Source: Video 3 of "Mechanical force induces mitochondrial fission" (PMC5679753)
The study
The authors ask how mitochondria in cultured cells respond to mechanical disturbance, using moving intracellular bacteria, an atomic force microscope tip, or growth on uneven surfaces, and test the part played by proteins of the mitochondrial division machinery.

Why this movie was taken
It is the DRP1-deficient condition of the bacterial experiment. DRP1 is a GTPase that assembles around mitochondria and divides them. The cells are human U2OS cells with DRP1 mutated by CRISPR, stably expressing a blue fluorescent protein in the mitochondrial matrix (shown red). They carry mCherry-Lifeact, which labels actin, and are infected with mCherry-labelled Shigella flexneri; bacteria and actin therefore share one colour (green). Shigella can propel itself through cytoplasm on actin comet tails. Left panel: merge. Right panel: apparently the mitochondrial signal alone, in inverted grey (dark = bright). Arrowheads are the authors' marks for places of interest. The printed clock runs from 0 to 1990 s, probably about 10 s per frame (inferred). Scale bar 2 µm.

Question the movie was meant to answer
In cells lacking DRP1, what happens to the shape and continuity of mitochondria when moving bacteria meet them?

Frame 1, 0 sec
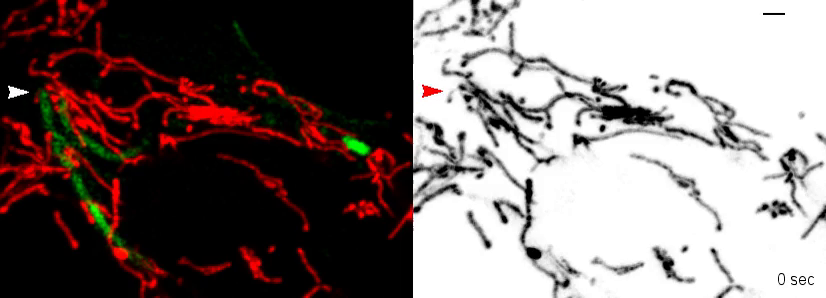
Mitochondria in this U2OS cell form a network whose shape depends on the balance between fusion, division and pulling along the cytoskeleton. Normally DRP1 assembles around a tubule and, by hydrolysing GTP, constricts it until it divides. With DRP1 mutated, fusion should be left largely unopposed, and the matrix marker fits this: many mitochondria are long, thin and sometimes branched, some bundled beside a large mitochondria-free oval that is probably the nucleus. The network is not one continuous tube, though. Short pieces are present, and several tubules carry bulbs or beads, including a large swelling near the lower bacterium. Such bulbs are known from other division-deficient cells.

Shigella supplies the mechanical challenge. It recruits host Arp2/3 through its surface protein IcsA, and actin polymerising behind one pole drives it forward. Here a bright rod, probably a bacterium, lies among mitochondria at one side of the nucleus, joined to long, curved, dimmer actin tracks that pass between and over tubules toward the arrowhead. A second compact bright body sits beside mitochondria at the far side and shows no clear tail. A single frame cannot give the direction of travel. The test is whether tubules without DRP1 bend and stretch, or thin and break, when a bacterium pushes against them.

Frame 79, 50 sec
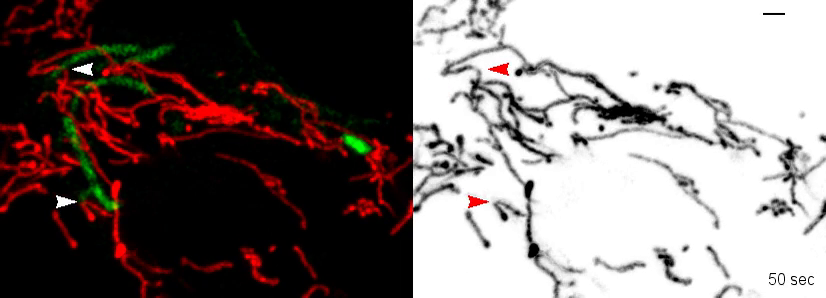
At least two actin tails sweep around the end of the mitochondrial bundle during this interval. Their leading ends pass the first arrowhead and turn along the upper tubules, covering roughly 13 µm in 50 s, a plausible Shigella speed. Actin assembles at the front while the older arc fades, as expected of a treadmilling comet tail. No bright bacterium is resolved at either front, so the drivers are probably dim or out of focus. The long tracks therefore probably did not belong to the lower rod, as I first suggested.

Mitochondria in the path part and recover. By 20 s a gap separates the upper tubule from the bundle where a tail crosses, which could be mechanical scission without DRP1, extreme thinning, or a link leaving focus. A stub then reaches into the gap, and by 50 s a faint strand spans it. Refusion, which needs no DRP1, is possible, but so is a bridge too thin to show matrix. The small piece at the outer edge, separate until 20 s, also comes to join the bundle by 50 s.

Near the lower arrowhead, bright bodies and actin shift beside a hairpin-shaped mitochondrion and a bulb-tipped one; neither clearly divides. Tubules away from the tails hold their shape.

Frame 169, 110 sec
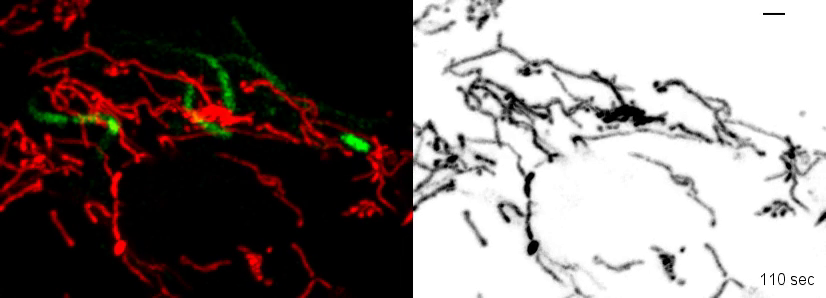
The tails keep deforming mitochondria, and the clearest response is bending without lasting breakage. Beside the nucleus, the thin tubule linking the bundle to the bulb-bearing mitochondrion starts almost straight. It is drawn sideways as the adjacent actin kinks and moves into the bundle, and looks faint around 90 s, but at 110 s it can be followed through a sharp bend. The membrane therefore probably tolerated this strain, although force on it was not measured. From about 80 s a thin side tubule also runs from this bend to the peripheral mitochondria, so the bulb-bearing mitochondrion now has a second connection. The strand between the upper tubule and the bundle thickens by 80 s.

The kinked tail fades from its end near the lower arrowhead, as older actin depolymerises. Its driver is either at the bright kink or farther out along the remaining arm.

The inner upper tail reaches the dense mitochondrial cluster by about 80 s and passes under or through it, advancing roughly 8 µm in the minute; the hooked tubule there shifts but persists. An outer tail then bends toward the same cluster. The compact body at the far side stays put and tailless, probably a non-motile bacterium.

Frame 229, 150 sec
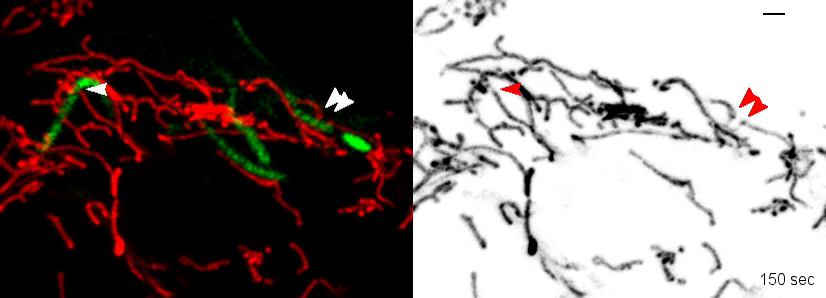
Three actin tails keep advancing through the network, and the mitochondria yield differently. Two emerge on the nuclear side of the dense cluster, each moving about 6 µm in 40 s. The inner one turns along the nuclear rim, probably deflected by the stiff nucleus, beside a tubule that stays intact. The second crosses the thin tubule under the cluster: the mitochondrion kinks at 130 s but can still be followed across by 150 s, so crossing alone need not sever it.

The outermost tail gives stronger evidence of breakage. As it reaches a fine tubule leading to the far mitochondria, a gap opens between 140 and 150 s, with an end near each arrowhead. Mechanical scission without normal DRP1 fits this timing, although loss of focus could mimic it.

Near the remaining arrowhead, the kinked tail bows into the bundle, whose tubules spread and seem parted at 150 s; unbundling or breakage could explain that. The bulb-bearing mitochondrion stays joined to the peripheral mitochondria, while the bundle arm it had bent with now ends beside that tubule and seems to have let go; close contact makes this uncertain. The tail's inner arm fades, so its driver probably lies along the other arm.

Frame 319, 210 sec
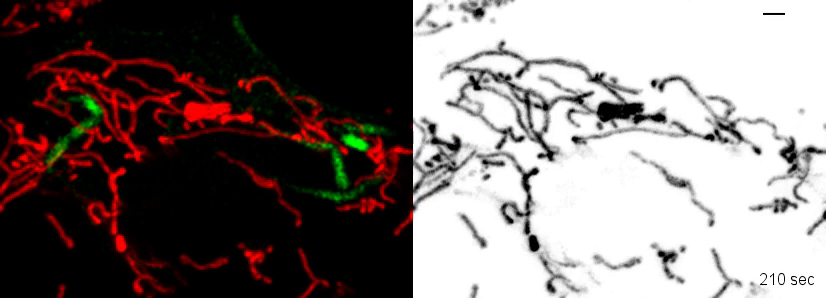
The mitochondria part at two places and recover at both. The kinked tail drives its bend deeper into the bundle, sweeping across the bundle's outermost tubule. That tubule is thin by 170-190 s and looks parted at 200 s, leaving a hooked end and a stub, but a thin strand joins them again by 210 s. A bridge thinned below detection, brief defocus, or rupture with rapid refusion could each explain ten seconds of separation. The bulb-bearing mitochondrion beyond becomes beaded with no tail on it; altered membrane tension might cause this pearling, but its constrictions are not clear divisions.

The gap beside the outermost tail closes by about 170 s and the fine tubule stays traceable, so my reading of breakage there is weakened: it either refused, since fusion needs no DRP1, or came back into focus.

The nuclear-rim tail advances about 8 µm and bends a branch of the far mitochondria without visibly cutting it. The tail beside it shifts largely sideways, so its actin is not fixed in place.

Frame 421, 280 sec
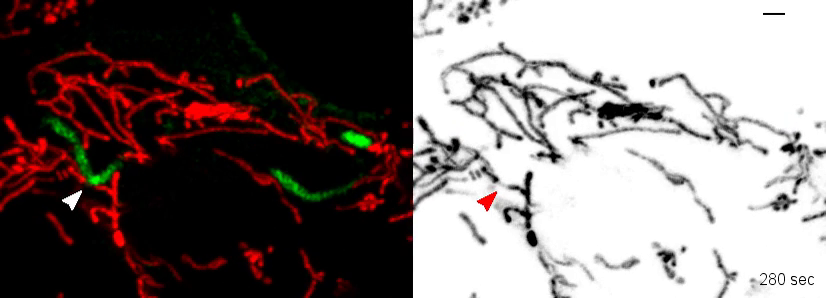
The kinked tail now puts mechanical load on a second link, the tubule joining the bulb-bearing mitochondrion to the peripheral bundle. Its bright bend travels about 8 µm along the inner bundle and reaches this tubule by 270 s, bowing it while it remains traceable. At 280 s the segment under the bend is very faint or interrupted beside the arrowhead, leaving a side stub on the bulb-bearing mitochondrion. Local stretching, or the start of rupture without normal DRP1, would fit; one frame cannot exclude defocus.

The short, fading arm marks where the bend has just been, so actin assembly, and perhaps the driver, is probably at the bend. That weakens my earlier placement of the driver along the other arm, which instead swings round as a unit. Neighbouring bundle tubules mostly stay continuous after it passes.

Across the nucleus, the earlier rim track fades and another tail turns along the nuclear margin, advancing roughly 5 µm in the last 30 s. The mitochondrion it approaches is still intact.

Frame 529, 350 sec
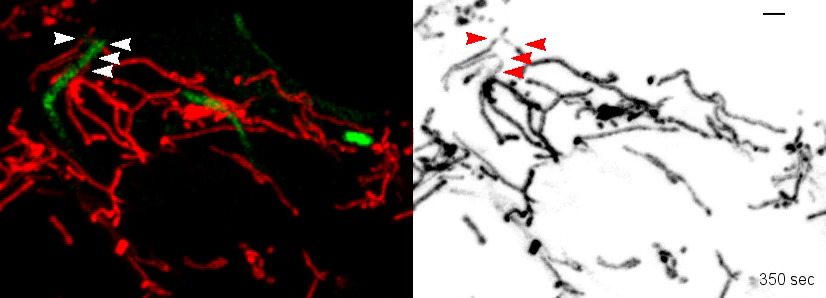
The clearest sign of multiple breaks so far comes as the kinked tail drives through the outer end of the mitochondrial bundle. From 290 s its outer end advances about 8 µm, drawing tubules along its flanks. The curled end of the upper arch separates by 310-320 s, and by 350 s several faint, parallel pieces lie on one side of the tail, facing tubule ends on the other. Mechanical scission without normal DRP1 fits, since the gaps open along the tail's path, although the dim pieces may be partly out of focus.

The old bend fades while the outer end extends, so the driver probably leads that end, and my 280 s placement at the bend was wrong. The link to the bulb-bearing mitochondrion is again traceable by 340 s, so it stretched, defocused or refused rather than breaking lastingly.

Across the nucleus, the other tail crosses an intact rim mitochondrion and advances about 11 µm into the dense cluster; the tubule beneath the cluster shifts without a clear lasting break.

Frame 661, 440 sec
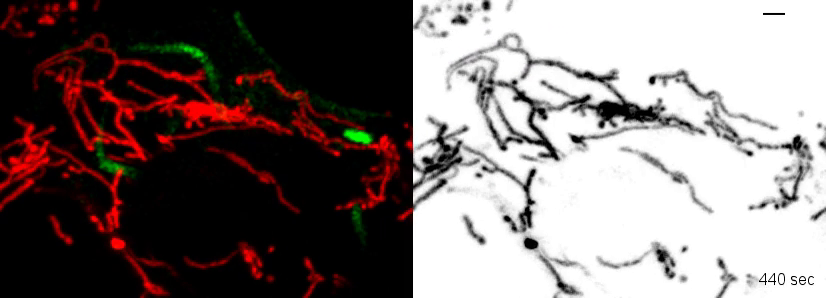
The outer mitochondria largely recover once the tail that stretched them has gone, which weakens my 350 s reading of multiple lasting breaks. That tail moves about 11 µm along the upper arch toward the dense cluster, and a fine strand spans the gap by 380-390 s. By 440 s the outer pieces appear joined to the arch again through a slender tubule carrying a small ring. Either the membrane had thinned or left focus without rupturing, or severed ends refused, since fusion needs no DRP1. The ring, which forms from about 410 s, is probably slack tubule curling as tension falls.

The other tail leaves the cluster and covers about 13 µm, crossing the bundle's branched tubule and threading between its long members, which shift but remain mostly traceable. It then bends sharply onto the tip of the bulb-bearing mitochondrion, whose link to the periphery still looks continuous. A third, faint actin streak appears beyond the far mitochondria.

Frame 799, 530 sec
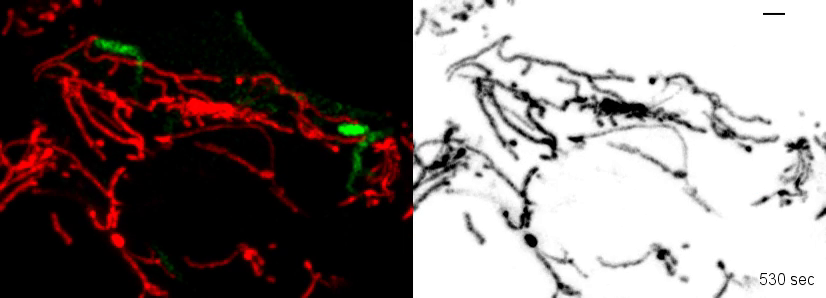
The mitochondria again bend under a bacterial push without lasting breakage, while one bacterium drops out. The tail that had run along the upper arch dims beside the dense cluster and is gone by about 490-500 s, so it stopped recruiting actin or left focus.

The tail bent at the bulb-bearing mitochondrion, now the kinked one, swings off its tip, and the peripheral link stays continuous. It then drives back through the bundle and turns along the upper arch, about 14 µm in 90 s. It runs along the branched tubule at 480-500 s; that tubule bends round a loop but can be followed from its upper to its lower part throughout, up to 530 s, so direct pushing along it did not sever it. The arch stays continuous when crossed, and its ring opens into a hook, supporting my reading of a curled, slack tubule.

At the far side, a second tail advances roughly 6-7 µm to the stationary bright body. A small mitochondrial piece beside it looks detached at 470-480 s but lies against its neighbours again by 530 s.

A very thin tubule also comes to bridge the dense cluster and the mitochondrion over the nucleus with no tail on it, probably pulled by microtubule motors.

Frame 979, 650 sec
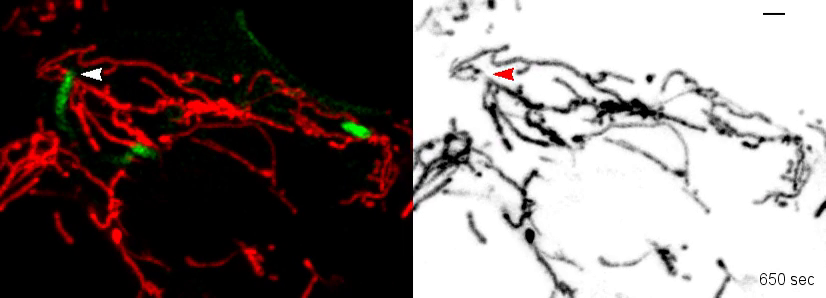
Two bacteria now strain the same junction, where the upper arch and the long bundle members meet, and the mitochondria largely recover from the first. The kinked tail turns round the outer tip and drives through this junction between 550 and 590 s, then continues along the bundle, about 16 µm in all. At 590 s the tail separates the arch from its outer piece and splits the bundle's apex, leaving faint tubules along its flank and loose ends at the arrowheads. By 610 s the arch is again continuous through a kinked strand and the apex has largely regathered. Twenty seconds favours stretched, thinned or defocused membrane over lasting rupture, though rapid refusion is possible.

A second tail emerges beside the bulb-bearing mitochondrion, crosses the upper arm of its fork, then runs alongside its peripheral link without cutting either, and advances about 13 µm up the bundle's flank. At 650 s it enters the junction, where a gap has opened; whether this persists is untested.

The far tail fades by 570 s, leaving the bright body tailless.

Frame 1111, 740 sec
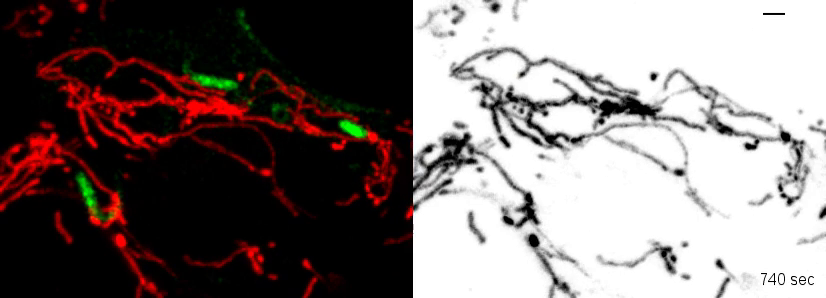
The mitochondria absorb two further bacterial pushes with little lasting breakage. The second tail leaves the junction by 680 s and follows the outside of the upper arch into open cytoplasm. It covers about 16 µm in all and ends against the arch's inner end, which it appears to press toward the dense cluster. In its wake the arch is traceable as one tubule by 690 s and the 650 s gap has largely closed, so that gap was probably transient stretching, defocus or a rapidly refused break.

The kinked tail hooks round the bundle's lower tip, then crosses the forked tubule of the bulb-bearing mitochondrion by 710 s. It bends there and swings round. The fork's free arm folds into a compact clump, but the peripheral link stays continuous under this load.

Meanwhile the bundle's lower tip comes to meet the tubule beneath the cluster. Fusion, which needs no DRP1, is possible, but the matrix marker cannot distinguish it from close contact.

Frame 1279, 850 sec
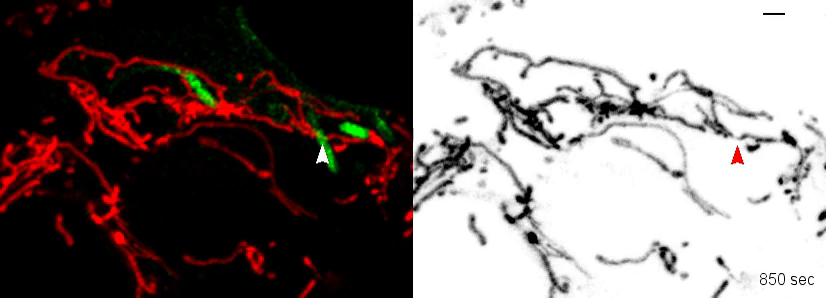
The mitochondria again part where bacteria push and mostly rejoin once they pass. The kinked tail drives about 18 µm from the bulb-bearing mitochondrion through the bundle and under the upper arch to the dense cluster. At 760-770 s it opens a gap in the peripheral link, which had stayed continuous until then; by 790 s the tubule is traceable again. Crossing the bundle's apex, it splays the members and one looks separated, but this regathers by 810 s. Such recovery fits transient thinning or defocus, or rupture with rapid refusion. At 850 s the branch between bundle and cluster looks interrupted, too recently to judge.

The second tail rounds the arch's inner end instead of stopping there, then advances about 15 µm in all, across the far mitochondria onto the nuclear side. The rim tubule is faint or perhaps broken at the crossing at 830 s; by 850 s it can largely be followed, with a thin stretch beside the arrowhead.

The bundle's lower tip and the tubule beneath the cluster now seem slightly apart, making contact likelier than my suggested fusion.

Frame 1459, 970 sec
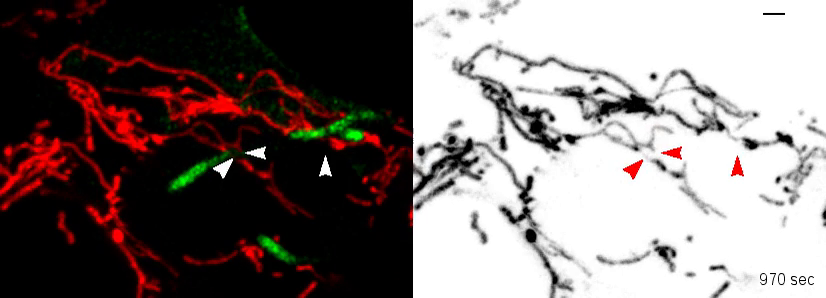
The tubule beneath the cluster gives the most persistent sign of a break so far, and it parts away from the bacterium. At 870 s the kinked tail indents this tubule while its descending arm, about 4 µm off and free of actin, is thin; the authors mark that arm with a differently coloured arrowhead. By 880 s the arm has parted, leaving a stub on the mitochondrion over the nucleus and a free end that curls back; the two stay apart to 970 s. Tension transmitted along the tubule could have ruptured a weak point without normal DRP1, though coincident spontaneous breakage is possible. Both ends remain visible, making defocus less likely.

The tail advances about 12 µm and drags the free arm onto the mitochondrion over the nucleus, which itself is interrupted from about 900 s; at 970 s its two pieces still face each other across a short gap. The branch between bundle and cluster stays with the cluster but lets go of the bundle by 900 s, and they remain apart there.

A third tail passes the far stationary body and crosses the rim tubule at its earlier thin stretch, where a gap appears by 950 s, too recently to judge. The second tail rounds the nuclear margin for roughly 15 µm, dimming and then brightening, probably as it changes depth.

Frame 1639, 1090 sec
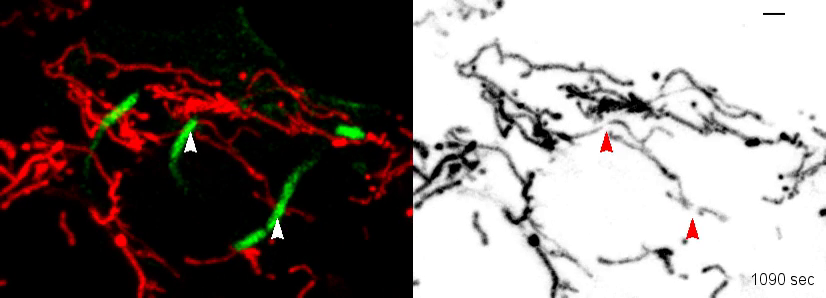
The mitochondrion over the nucleus regains continuity after the kinked tail leaves, but the broken arm does not heal where it parted. The mitochondrion's facing pieces meet by 1010 s and it runs unbroken at 1020-1030 s, joined to the tubule beneath the cluster at a new junction where the dragged arm was laid against it. The arm's curled end stays free. With both ends visible for about 100 s, rupture followed by fusion, which needs no DRP1, is plausible, but contact cannot be excluded. The rim tubule also becomes traceable at its gap by 1010-1030 s.

Connections change without bacteria touching them too: the arch lets go of the dense cluster at about 1030 s, while a thin branch rejoins bundle and cluster at 1010-1030 s and is lost again by 1060 s.

The third tail then loads the mitochondrion over the nucleus, advancing about 11 µm in all. Its lower end looks parted at 1050 s, connected by a faint strand at 1070 s and interrupted again at 1090 s, so thinning or scission remains open. The second tail crosses the nuclear region, probably above or below the nucleus, and reaches the tubule beneath the cluster by 1090 s, where a new gap appears.

The kinked tail travels about 20 µm, crossing the bulb-bearing mitochondrion's peripheral link without lasting breakage, then splays the bundle.

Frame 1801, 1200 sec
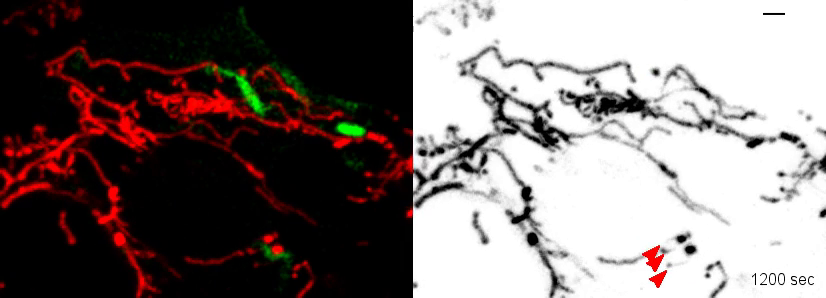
The clearest fragmentation so far occurs in the mitochondrion just outside the nuclear margin, struck by the third tail. By 1110 s its thick end separates from its thin shaft; as the tail swings sideways, that end divides into two bodies by 1140 s, which round up between 1160 and 1200 s. Fine strands near the arrowheads may still link them to the shaft, so scission is incomplete or ambiguous. Mechanical force without normal DRP1 could squeeze matrix into bulbs joined by thin necks. The tail collapses into a faint patch, so its bacterium stopped recruiting actin or left focus.

The mitochondrion over the nucleus regains continuity by 1120 s and the gap beneath the cluster closes by 1110 s, favouring thinning, defocus or rapid refusion. The second tail crosses the cluster and disappears by 1140 s.

The kinked tail advances about 13 µm, slowing against the cluster and bending the arch's free inner end round with it. That tip looks separated at 1160 s but forms a continuous hook by 1200 s, still apart from the cluster.

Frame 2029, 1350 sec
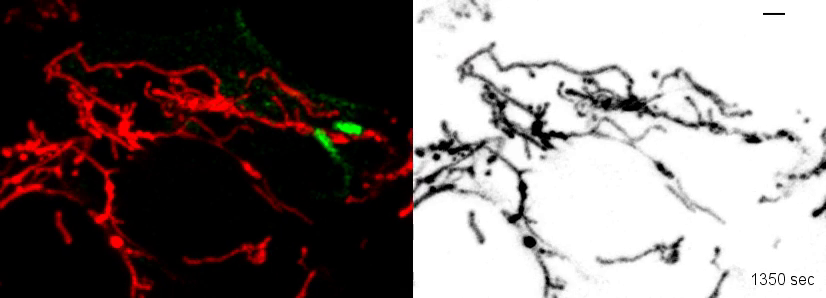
The rim tubule leading from the dense cluster to the far mitochondria gives one of the better candidates for breakage followed by repair. At 1220 s the kinked tail's leading end crosses it, and the tubule parts beside the arrowhead into a free end capped by a bulb. The gap persists as the tail goes through and leaves, but the tubule is traceable again by 1320 s. Rupture followed by refusion, which needs no DRP1, is plausible, with matrix pooling at the recoiled end; a thin undetected bridge is still possible.

The mitochondrion outside the nuclear margin also recovers. Its two round bodies draw together by 1250 s and rejoin the shaft as a looped end by 1270-1300 s, while the third tail's actin disperses. My 1200 s fragmentation was therefore not lasting; thin necks may have kept the pieces connected.

With no tail on it, the arch's hooked inner end meets a stub rising from the cluster from about 1310-1320 s; contact or fusion would look alike.

The kinked tail advances about 16 µm across the nuclear region, turning back to the rim tubule beside the stationary body, where the tubule stays continuous at 1350 s.

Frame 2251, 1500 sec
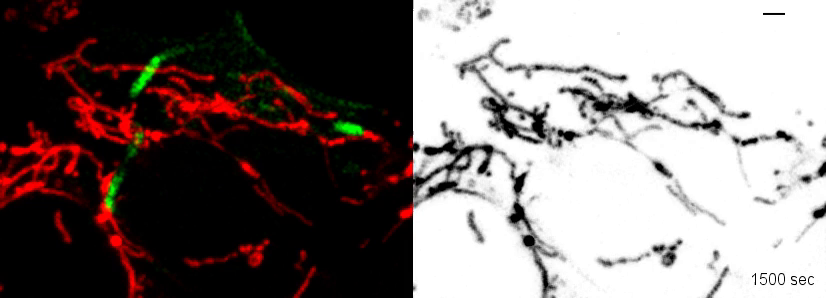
The upper arch loses its recent connection to the dense cluster without a bacterium on it. Its inner end still meets the cluster's stub at 1360-1380 s, thins away, and by 1420 s is a free tip that stays apart through 1500 s. The kinked tail is about 4 µm away near 1410 s, but the connection was under two minutes old, so a weak contact letting go is the simplest reading; transmitted tension or rupture without normal DRP1 remain possible.

That tail advances about 22 µm. It parts or severely thins the rim tubule beside the stationary body by 1360 s; the link strengthens at 1430-1450 s, then is only a faint strand by 1490-1500 s. The tail then crosses the far mitochondria, whose crest fades at 1420 s but is continuous by 1450 s, so that was not lasting. It turns back along the cell edge and crosses the arch, still traceable, at 1500 s.

A very thin tubule grows from the rim tubule toward the mitochondria below, free of actin and probably motor-pulled. Another tail brightens beside the bulb-bearing mitochondrion, whose peripheral link looks intact.

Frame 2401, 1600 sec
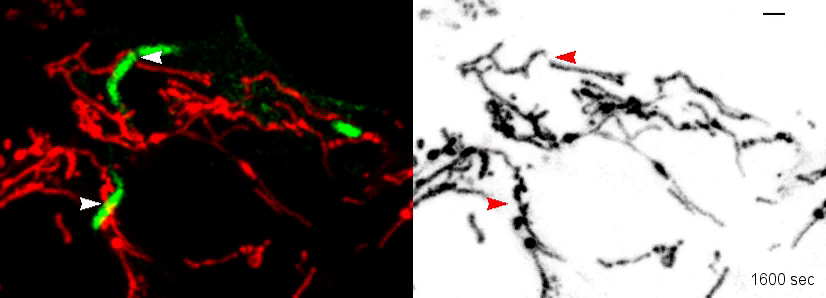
Two bacteria strain the bundle from opposite directions, and new breakage candidates appear where their actin stays pressed against tubules. The kinked tail drives from the arch through the bundle, while the tail beside the bulb-bearing mitochondrion heads the other way. At 1530 s both lie in the bundle, splaying its lower members, which regather by 1560-1580 s, so passage alone again causes no lasting break.

The outward tail crosses a still continuous arch by 1580 s, then its tip nearly stalls near the cell edge. Its body bows sideways, and at 1600 s the arch seems parted, with one end curled up along the tail. Lateral load could have ruptured the tubule without normal DRP1, but one frame cannot exclude thinning or defocus.

The kinked tail covers about 13 µm, slowing as it runs along the bulb-bearing mitochondrion. By 1580 s that shaft is strongly beaded. Matrix signal between beads is weakest at the arrowhead then, but does not vanish and is stronger again by 1600 s, so pearling with narrow necks fits better than scission, although touching separate beads could look alike. The link to the periphery also looks beaded.

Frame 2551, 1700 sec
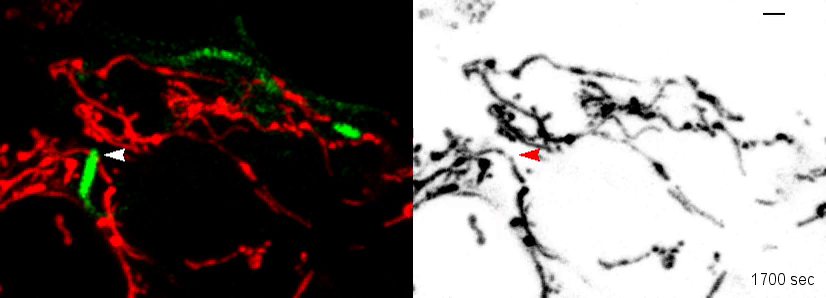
The upper arch regains continuity once the outward tail stops pressing on it. The tail stays nearly stalled, bowed against the arch, until 1630 s, and the two ends remain apart. It then slides along the cell edge toward the far mitochondria, advancing about 9 µm while its actin dims. The ends approach by 1650-1660 s and, after another thin spot at 1680 s, form one tubule by 1700 s. My suspected rupture there was therefore not lasting; with both ends visible, scission and refusion is plausible, but a thin bridge could have persisted.

The bulb-bearing mitochondrion also recovers partly: its beads draw into a short rod that largely rejoins the lower shaft, favouring pearling with thin necks over complete division. Its neck to the peripheral link stays narrow or interrupted. The kinked tail remains against the shaft until 1660 s, then reverses and advances 6-7 µm onto that link. Where the outward tail arrives, the far crest looks faint, too recently to judge.

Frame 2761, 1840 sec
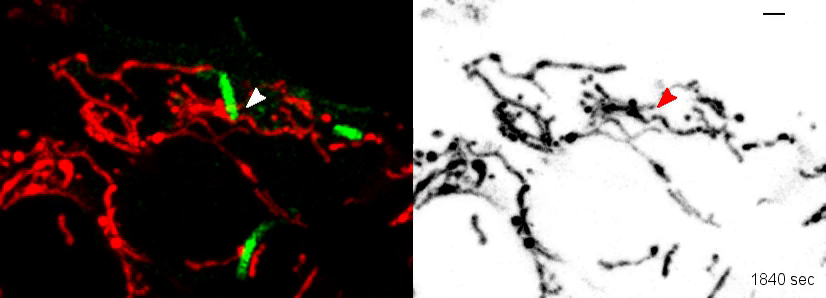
Bacterial pushes again open mostly transient gaps, but the beaded mitochondrion across the nucleus may now be splitting. As the kinked tail crosses the bulb-bearing mitochondrion's peripheral link, the link looks interrupted at 1720 s; by 1740 s it runs unbroken to the shaft, so its narrow neck at 1700 s was not a lasting break. The tail covers about 12 µm by 1770 s, then only about 5 µm by 1840 s as it bends round the arch's free tip into the dense cluster, perhaps meeting resistance there.

Another tail appears faintly at 1740 s and advances about 12 µm. It parts the lower end of the mitochondrion over the nucleus at 1790-1810 s, leaving a small outer fragment, but the tubule is largely traceable by 1840 s. Thinning, defocus or rapid refusion could explain this. By then the tail lies between the beaded mitochondrion's shaft, now bulb-tipped, and a separate rod. Scission without normal DRP1 fits, but persistence is untested.

The outward tail's actin disperses while the far crest remains traceable.

